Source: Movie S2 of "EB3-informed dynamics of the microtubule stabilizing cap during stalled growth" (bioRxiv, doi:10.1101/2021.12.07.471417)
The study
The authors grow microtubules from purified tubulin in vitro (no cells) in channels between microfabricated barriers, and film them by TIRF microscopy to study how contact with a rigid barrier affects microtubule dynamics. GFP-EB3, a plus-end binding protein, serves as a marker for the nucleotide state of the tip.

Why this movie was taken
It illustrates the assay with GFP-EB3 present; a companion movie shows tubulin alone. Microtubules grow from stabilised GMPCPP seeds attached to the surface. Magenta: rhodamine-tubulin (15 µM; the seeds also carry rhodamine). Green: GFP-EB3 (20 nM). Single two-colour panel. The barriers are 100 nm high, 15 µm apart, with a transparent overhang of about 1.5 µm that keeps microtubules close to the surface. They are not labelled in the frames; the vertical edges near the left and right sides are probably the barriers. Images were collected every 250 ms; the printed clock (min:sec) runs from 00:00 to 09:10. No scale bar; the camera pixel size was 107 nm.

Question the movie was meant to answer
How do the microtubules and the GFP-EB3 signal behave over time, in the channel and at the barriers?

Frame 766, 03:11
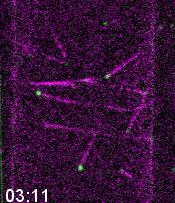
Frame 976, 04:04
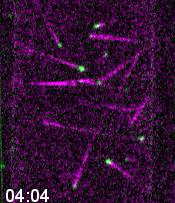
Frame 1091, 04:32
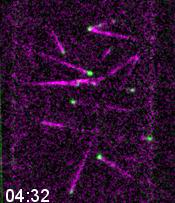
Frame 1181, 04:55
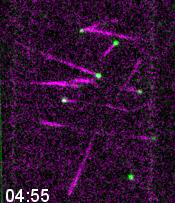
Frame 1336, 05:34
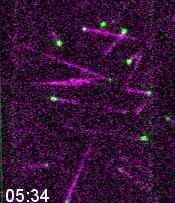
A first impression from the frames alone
Depolymerisation seems to pause where a shrinking microtubule crosses another one. Seen: at 08:23 the steep microtubule has lost the segment beyond the long diagonal, and its remaining shaft ends at that crossing. The notes put loss of the lower segment by 08:24 and of the rest only by about 08:31, although other lattices lose 3-5 µm in 4-5 s. At 03:11 the shrinking steep microtubule also ends close to the diagonal's tip. At 06:55 the upper-right diagonal has shrunk to its crossing with the horizontal microtubule, and it disappears by 07:00. Established: GDP lattice normally unravels fast and continuously, and no crosslinker was added. Inference: a crossing filament may sterically hinder outward-curling protofilaments or hold the lattice near the surface, briefly slowing shrinkage. The notes do not connect these cases. Three coincidences could be chance, and GTP-like islands or surface defects are alternatives.

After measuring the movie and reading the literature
Shrinking microtubules show no pause at crossings
In the three cases named, a shrinking microtubule end moves straight through the place where it overlaps another microtubule with no stop longer than about half a second to a second; the apparent pause came from widely spaced still frames.

The proposal was that a shrinking microtubule hesitates where it crosses another one, perhaps because the crossing filament hinders peeling protofilaments. First, what could not be tested: the decoded frames are 1 s apart (2 s in Movie S1), so delays below about half a second to a second are invisible, and no height information shows whether filaments touch.

The stills are genuine: a shrinking end does lie near a crossing at about 03:10, 06:55 and 08:23. But any end shrinking along a crossed filament passes the crossing, so the test is whether it stays there. In kymographs of all three cases the lattice is lost as an oblique front with no step. The crossing pixel stays bright because the second microtubule remains.

None of the three cases (0 of 3) pauses for a second or more. A kymograph model gave delays of 0, 0 and -0.5 s. When I spliced 2 s or 4 s pauses into the same kymographs, it returned them within 0.5 s. Edge timing gave 0.13, 0.44 and 0.26 s, inside the scatter found elsewhere. Fitting nine crossings in both movies identically gave no delay above half a frame (0 of 9), although one of those fits was poor; five of 39 positions without a marked crossing gave a full frame or more.

The slow-looking loss at 08:24-08:31 is ordinary: 3-4 um at about 0.7 um/s takes 5-6 s, and other events ran at 0.4-1.2 um/s.

Two results point the other way. One seed crossing in Movie S1 gave 1.5 s with a longer window and zero with the common one. And shrinkage slowed at least two-fold after four of nine crossings, including the 03:10 case, against seven of 39 other positions. That is not a clear excess, two of the four are seed crossings, and the other two named cases did not slow. It is a weak hint about speed, not the pause that was proposed.

The source paper's figures of this assay (Figs 1, 2, 5, S1, S4) do not plot shrinkage at crossings, and its model leaves depolymerisation out. The nearest paper I opened finds that neighbours limit shrinkage when MAP65 crosslinks them. I found no report on bare crossings, from titles and abstracts only.

Seen: passage through the crossings without a measurable stop. Inferred: why the stills misled. Untested: any mechanism, and any crossings beyond the nine fitted.

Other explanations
(a) A crossing filament blocks peeling and causes a pause of 1 s or more: about 2%. Against: 0 of 3 and 0 of 9. For: one S1 fit of +1.5 s that vanishes with a shorter window.
(b) A brief delay under 0.5 s, or slower shrinkage after a crossing: about 5%. For: 4 of 9 slow two-fold, including A. Against: 7 of 39 positions without a marked crossing do too; B and C do not slow; two of the four are seed crossings near a bright seed, and one is a poorly tracked event.
(c) Site-to-site variation in shrinkage (islands, surface attachment, lattice structure): fronts bend away from crossings as well, so variation is real; its cause is untested.
(d) Repeated frames: no two successive decoded frames are identical (minimum mean difference 16.7 grey levels).

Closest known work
Nearest opened: PMC3578873 (MAP65 bundles, keyword passages). Same: a neighbouring microtubule and shrinkage. Differs: the shortening is limited in crosslinked bundles, and without MAP65 single microtubules shrank to the seed; here crossings are bare and show no pause. Nothing positive is left as new.
PMC7280784 (CLASP repair, keyword passages): with tubulin alone 81% of severed plus ends shrank to the seed and 19% were rescued. Same: mostly uninterrupted shrinkage; differs: laser cutting, no match on crossings.
PMC3260198 (GMPCPP islands promote rescue; opened, searched words gave no match, a check, so abstract only): sites made by a nucleotide analogue.
Not opened, abstract openings only: PMC7423891 (islands and depolymerisation), PMC8213705 (vimentin stabilises microtubules by contact). Seven searches showed no paper on pausing at bare crossings; they cover titles and abstracts only.

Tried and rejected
The first edge-tracking run used a wrong position range (pixels versus half-pixels), so its speeds were discarded; corrected in a check. Edge fits of +2.45 and +3.25 s at S1 seed crossings lie inside that movie's spread elsewhere (97.5% at 4.37 s); model fits gave +1.5 and 0 s, then 0 and 0. Edge tracking of the lower steep microtubule and one S1 event was poor; both remain in the pooled edge-time null of a check and widen it, but neither was used in the a check comparison. The outermost crossings of case A and of the bottom-right microtubule could not be fitted (too little lattice beyond). Null positions are those with no crossing marked by me; some faint overlaps may remain. The local speeds depend on window length: case A halves in every fit, case B rises or stays level.

